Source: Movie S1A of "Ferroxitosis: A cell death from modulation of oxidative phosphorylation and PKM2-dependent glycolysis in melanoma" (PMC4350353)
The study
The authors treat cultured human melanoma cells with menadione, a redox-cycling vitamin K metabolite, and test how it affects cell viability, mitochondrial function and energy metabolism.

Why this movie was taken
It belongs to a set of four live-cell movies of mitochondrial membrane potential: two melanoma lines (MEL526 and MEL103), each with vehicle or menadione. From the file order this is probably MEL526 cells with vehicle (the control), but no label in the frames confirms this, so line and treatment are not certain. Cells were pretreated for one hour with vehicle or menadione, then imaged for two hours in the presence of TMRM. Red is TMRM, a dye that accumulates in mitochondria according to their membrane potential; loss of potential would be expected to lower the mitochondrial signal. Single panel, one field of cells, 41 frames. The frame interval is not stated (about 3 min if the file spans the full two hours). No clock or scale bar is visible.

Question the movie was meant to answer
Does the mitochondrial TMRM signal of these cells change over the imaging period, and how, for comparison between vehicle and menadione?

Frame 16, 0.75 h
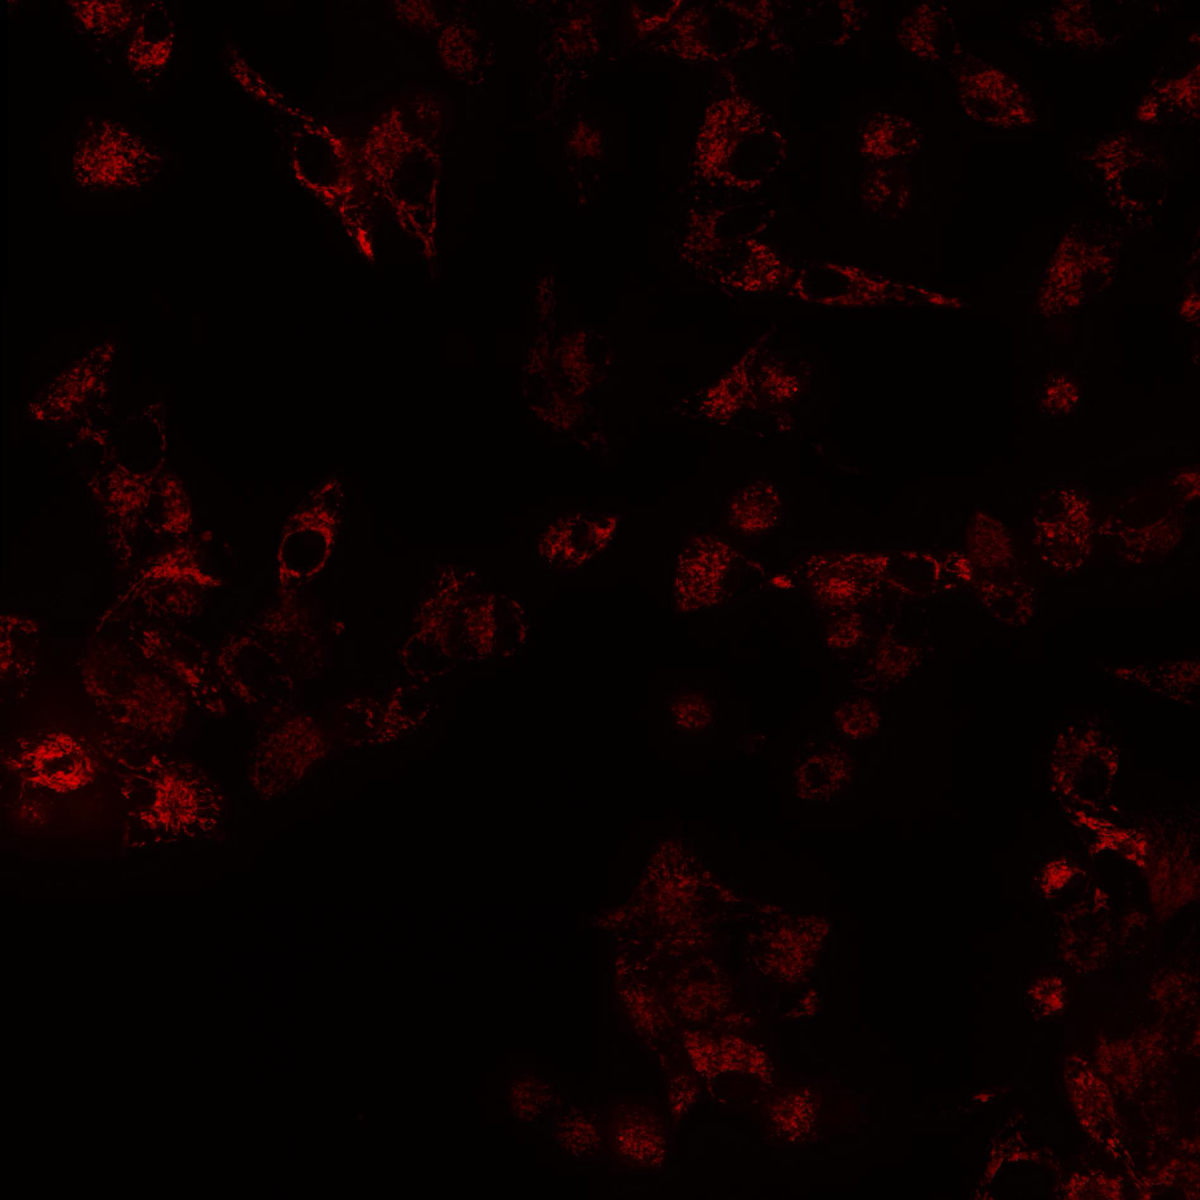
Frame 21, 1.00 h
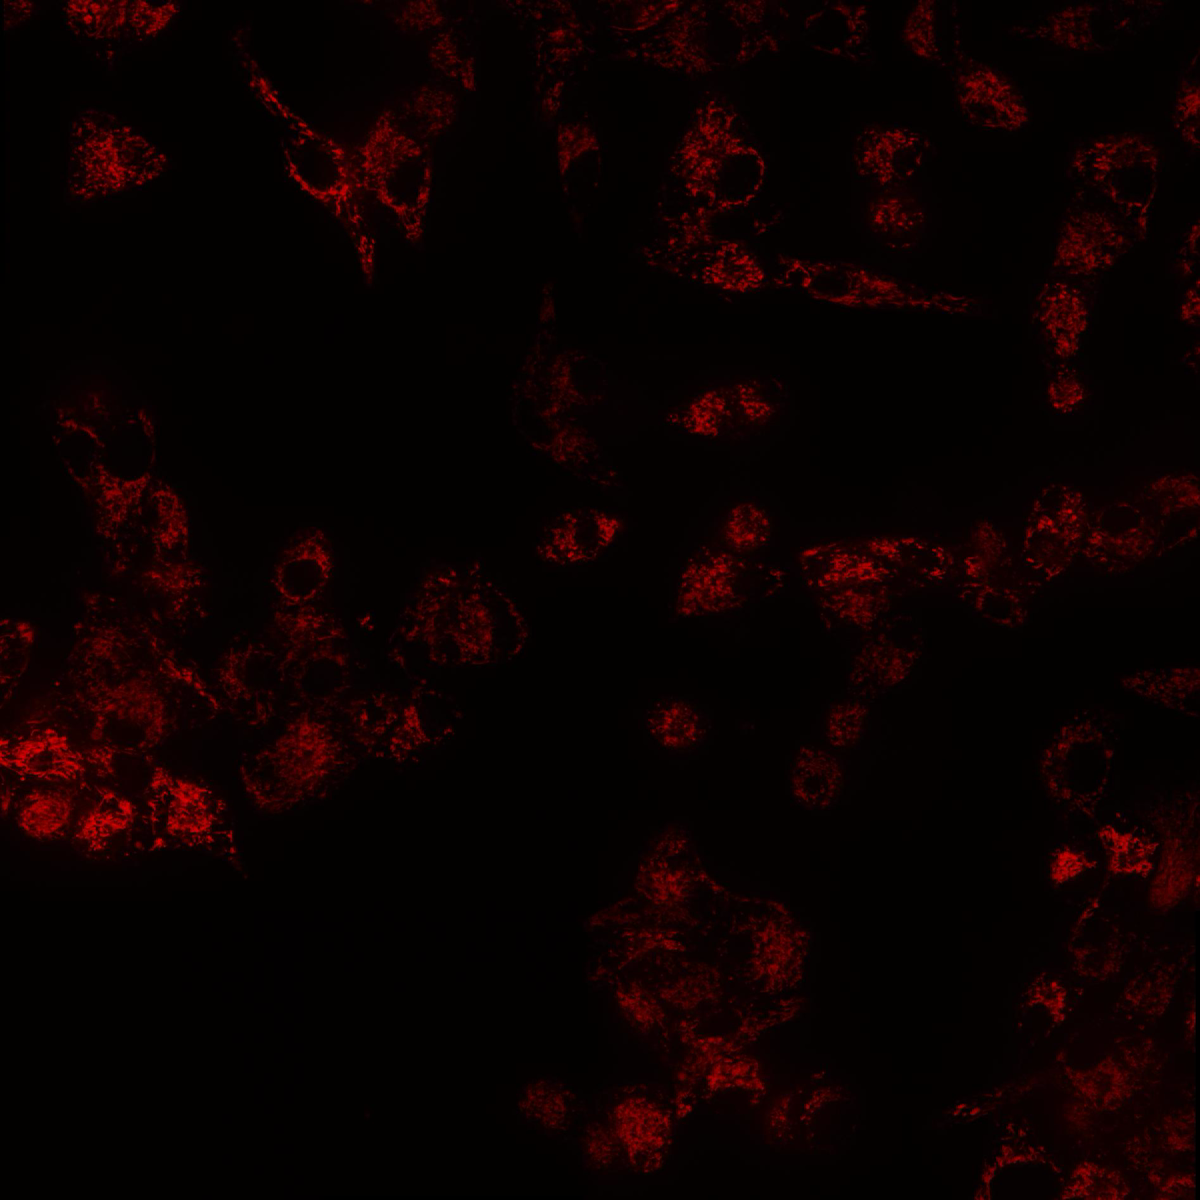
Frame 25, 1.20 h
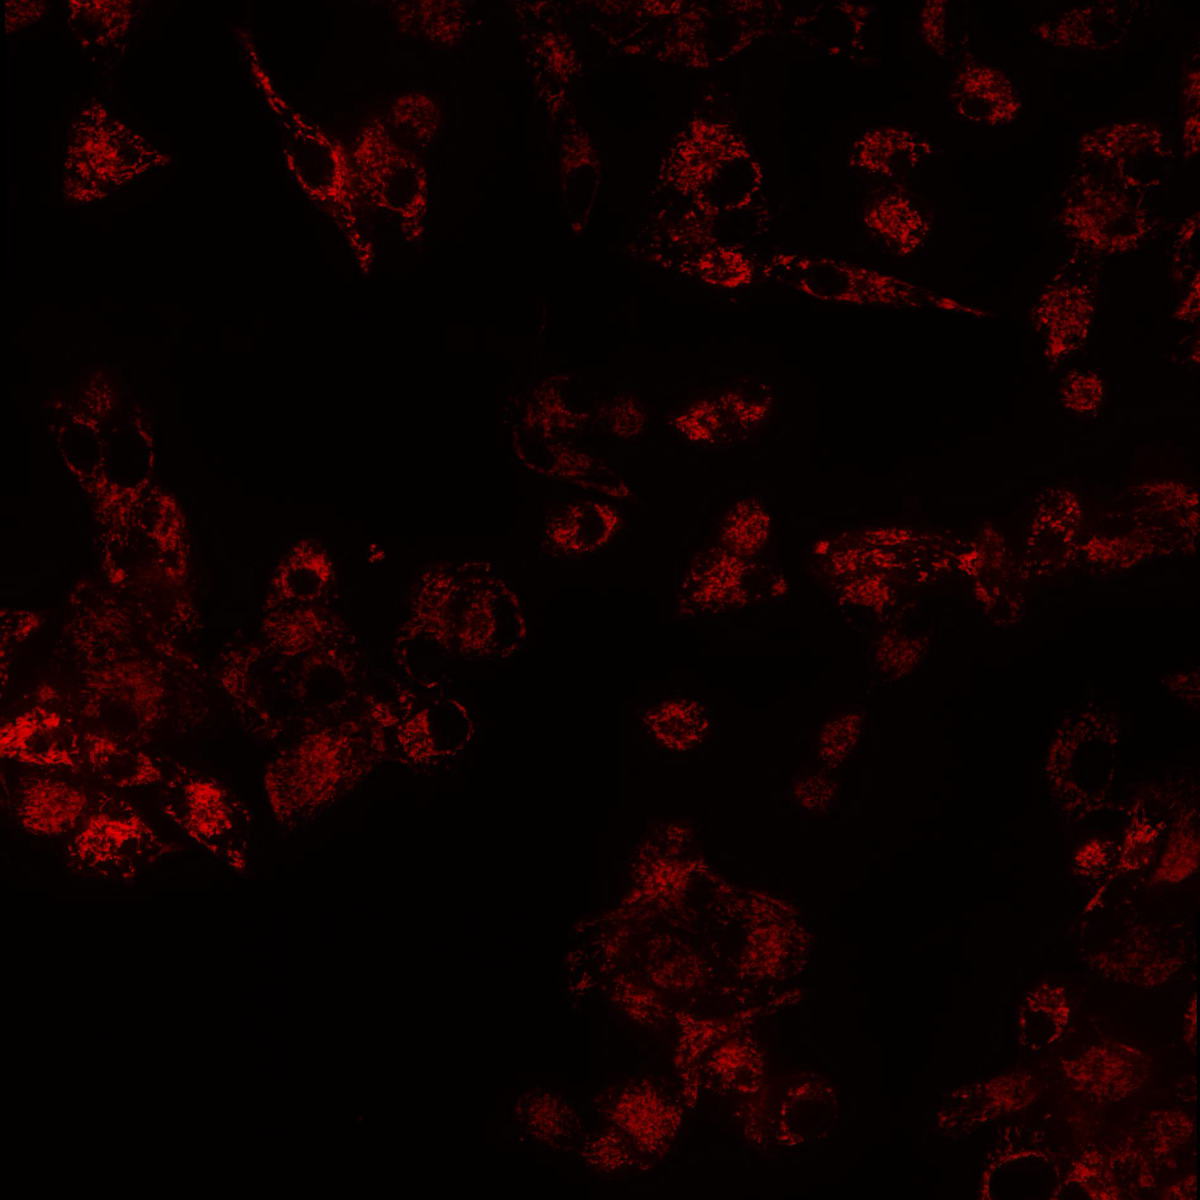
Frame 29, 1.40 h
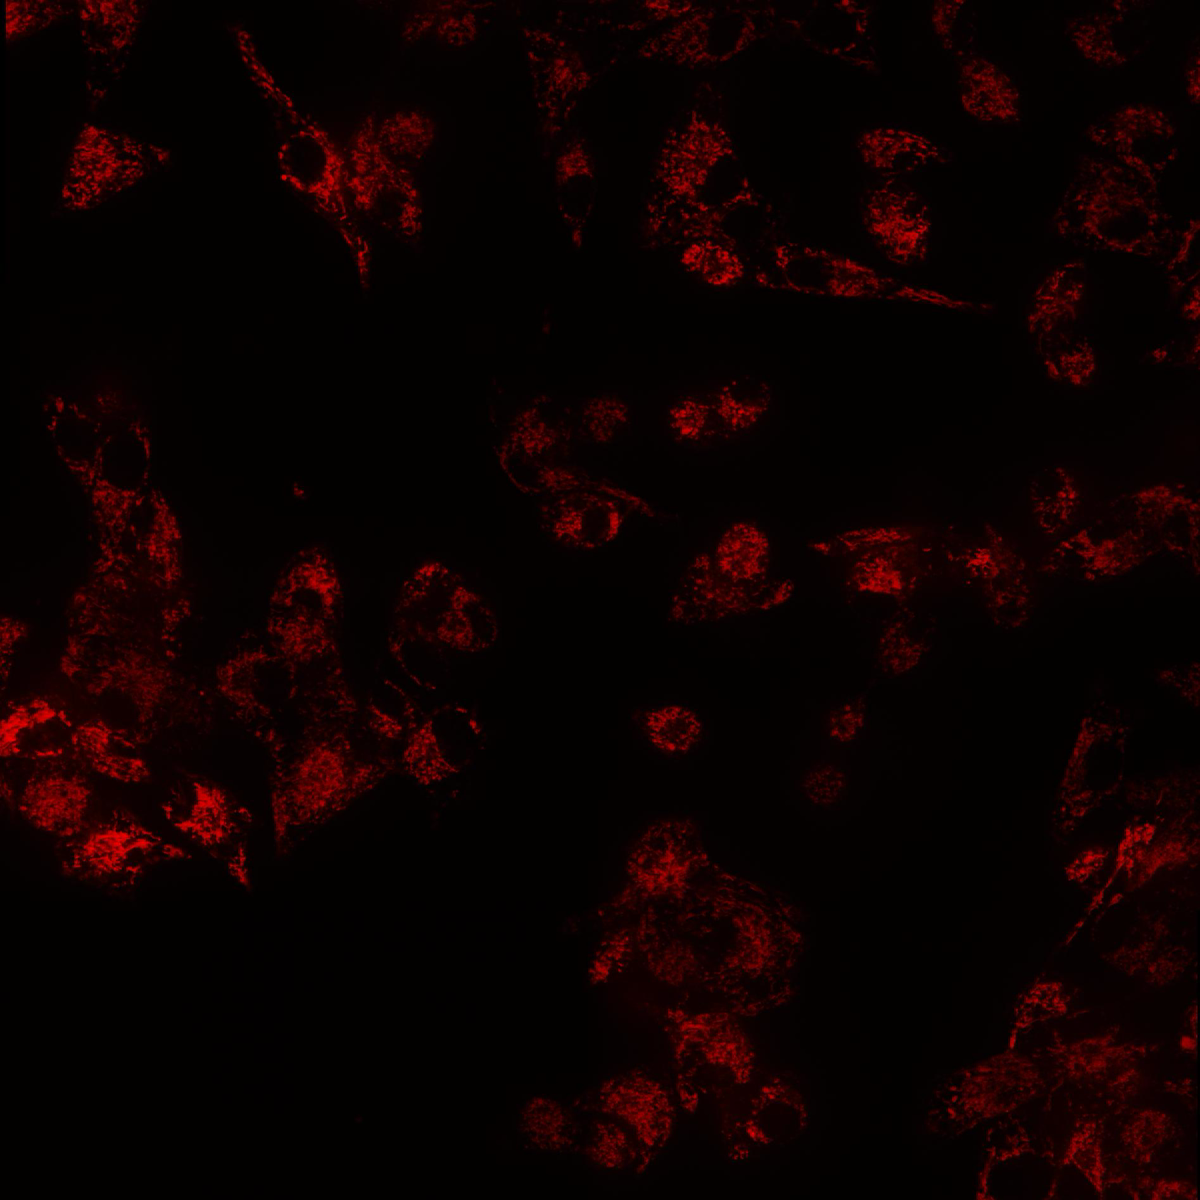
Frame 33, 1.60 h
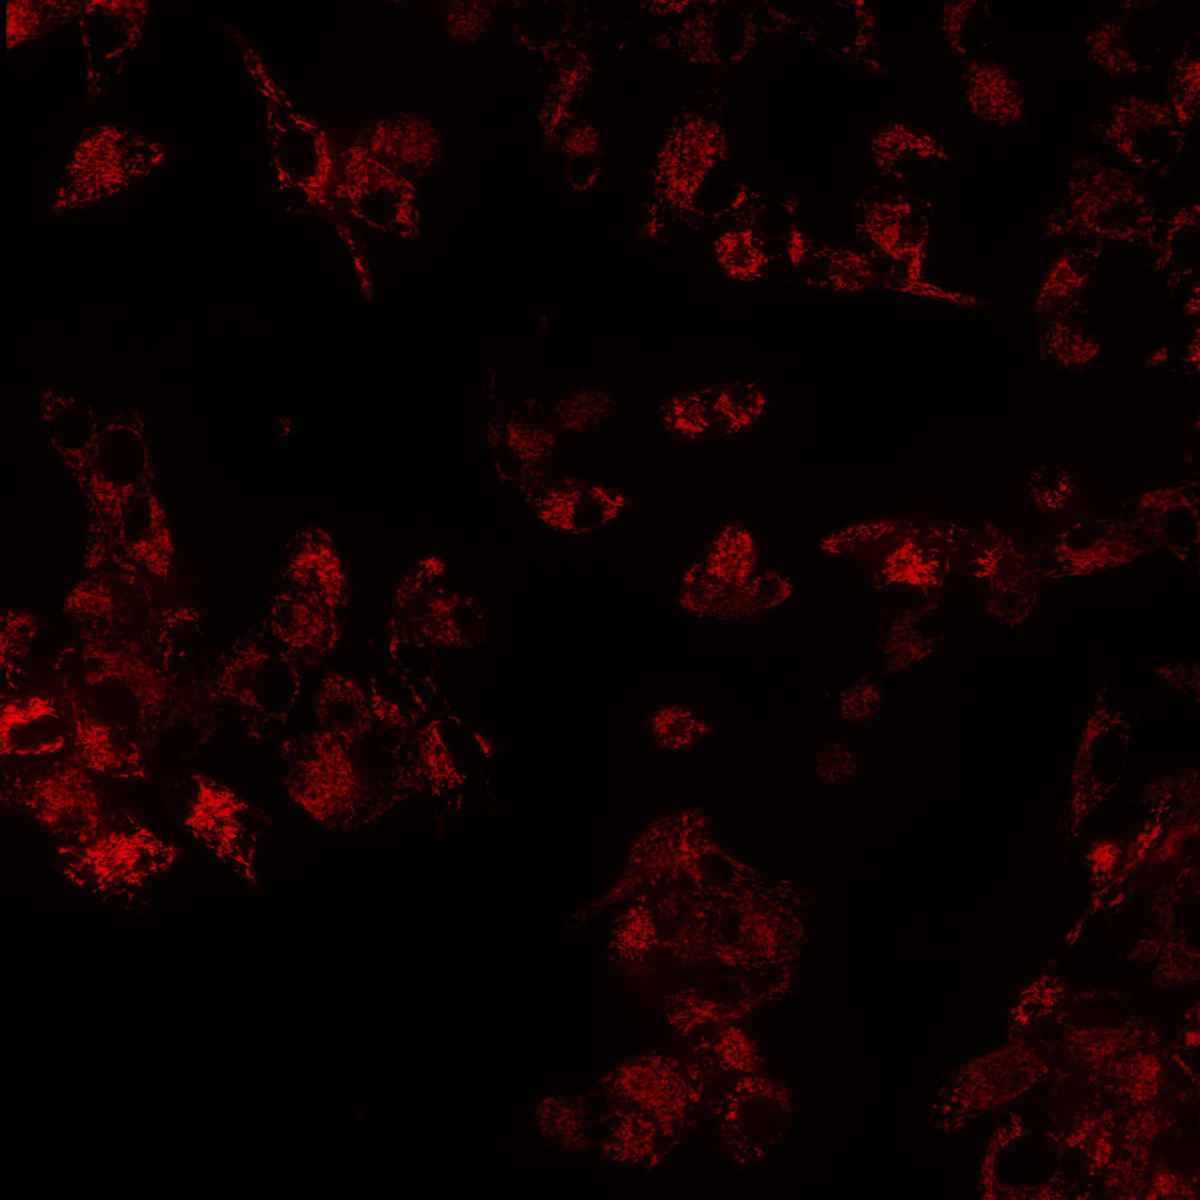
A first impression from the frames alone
A tiny detached TMRM-positive body crosses cell-free space, then stalls and dims. Seen: a speck about the size of a few mitochondrial grains lies outside any visible cell from about 0.55 h. From 1.00 h it can be followed away from the cluster into the empty gap, crossing roughly three nuclear diameters by about 1.60 h while its neighbours barely move. It then stays nearly still and becomes faint by 2.00 h. The notes never mention it. Linking the early speck (0.55-0.75 h) to the later one is uncertain. Known: migrating cells can shed mitochondria in migrasomes or other large vesicles, and cell fragments can crawl. Inference: it could be a fragment or vesicle holding polarized mitochondria, or mitochondria at the tip of an unstained thin process. Floating dye-binding debris is the main ordinary alternative, although the stepwise path and later arrest do not look like steady drift.

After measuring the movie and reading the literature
Tiny mitochondria-filled fragment travels between melanoma cells
In one movie, a single body far smaller than a cell, holding a few grains that look like working mitochondria, crosses empty space between melanoma cells faster than the cells around it move and then stops; it is most likely a piece of a cell, but what it is and whether it moves by itself were not tested.

What cannot be tested comes first. The movie has one dye, one plane and no transmitted light, so neither the identity of this body nor the force moving it can be established. This is one body in one movie, with no comparable traveller in three sibling movies.

What is seen is real. In this probably untreated melanoma culture, a body less than half a nucleus wide lies in cell-free space and usually resolves into two to four grains the size of mitochondria. Until about frame 33 its grains are about as bright as those of whole cells. Signal falls to background around it, with no visible tether, though a faint process could be missed.

From frame 21 to 33 it travels a net 211 pixels along a 249-pixel path. Because that window was picked by eye, I repeated the test allowing for the best window anywhere: p=0.001 within frames 21-41 and 0.003 within frames 12-41. The whole track, start to finish, gives p=0.013. Before frame 16 and after frame 34 movement is not significantly directed. Median speed is 24 pixels per frame, against 3.6 for cell patches. None of 48 steps by the three isolated cells I could follow reached 24, a thin control. Drift and repeated frames do not explain it.

Several measurements go against a crawling, freshly shed fragment. A very similar body is already outside cells in frame 1. It disappears in frames 8-10 and 17-20 while neighbours stay equally sharp, so it probably moves in and out of focus like something loose. The late dimming partly reflects defocus and partly recovers, but one sharp late frame is still dim. Thermal motion alone could give steps of this order; persistence excludes pure diffusion but not flow.

I favour a cell fragment or large vesicle with polarised mitochondria at about 55 percent, more likely carried than self-propelled. Drifting debris is the main rival at 27 percent.

All five main figures and the supplement text were checked; the paper uses Movie S1 only to say menadione leaves membrane potential unchanged. The nearest paper opened describes blebbisomes, nucleus-free bodies from cancer cells including melanoma, with functional mitochondria and independent motility. Another describes 2-6 micrometre mitochondria-containing vesicles from melanoma. Only a single measured run and arrest is left as new: a curiosity worth a marker experiment.

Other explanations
1. Dye-binding debris or apoptotic fragment carried by local flow, then stuck (about 27%). For: vertical excursions, similar body in frame 1, step size, arrest. Against: several mitochondria-like grains as bright as the cells'; curved path; specks in sibling movies do not drift, but those are other wells and may be stuck. No free particle in this field gives a flow control.
2. Mitochondria at the tip of a thin unstained process, or carried by an extension below the plane (about 13%). For: focus appears to shift around f5-8; sibling movies show isolated-looking mitochondria along dim edges. Against: no tether or haze; nearly constant size over about 200 px.
3. Cap of a whole small cell grazed by the section (about 4%). Against: constant size over about 20 frames, no halo.
4. Noise, compression, or false linking (about 1%) for f21-41. The f16-f21 link (28 px over a 4-frame gap) is likely, the f1-f12 link uncertain.

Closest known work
Nearest, opened: PMC11906356, blebbisomes: 5-20 um nucleus-free large EVs released by cancer cells including mouse B16-F1 melanoma, and EVs that appear to be blebbisomes from human MV3 melanoma; TMRE signal similar to cells and lost with FCCP; 'motile independently of cells'. Same: isolated, several mitochondria-like grains, dye signal like cells', moves alone. Differs: this body is at or below the small end by rough scale, blebbing cannot be seen, identity untested; the passages I read gave no track or speed.
PMC10799373, opened: extracellular lipidosomes, 2-6 um, human FEMX-I melanoma, containing mitochondria and lipid droplets. Differs: no directed travel in the passages read.
PMC12540046, opened: commentary saying blebbisomes move without a tether, perhaps by blebbing plus environment.
PMC12341899 (not opened, search openings): enucleated cells still locomote.
PMC9023195 (not opened): migrasomes on retraction fibres.
What is left as new: only one measured run and arrest of one small body in a human melanoma culture.

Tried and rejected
Stage drift; duplicated frames; pure random walk, also after correcting for window choice; visible tether or halo; a comparable traveller in 3 siblings; steady dimming; release during the movie, not shown. Weak points: whole-cell speed control has only 3 tracks; no flow control possible; no identity test possible. First script failed on import.

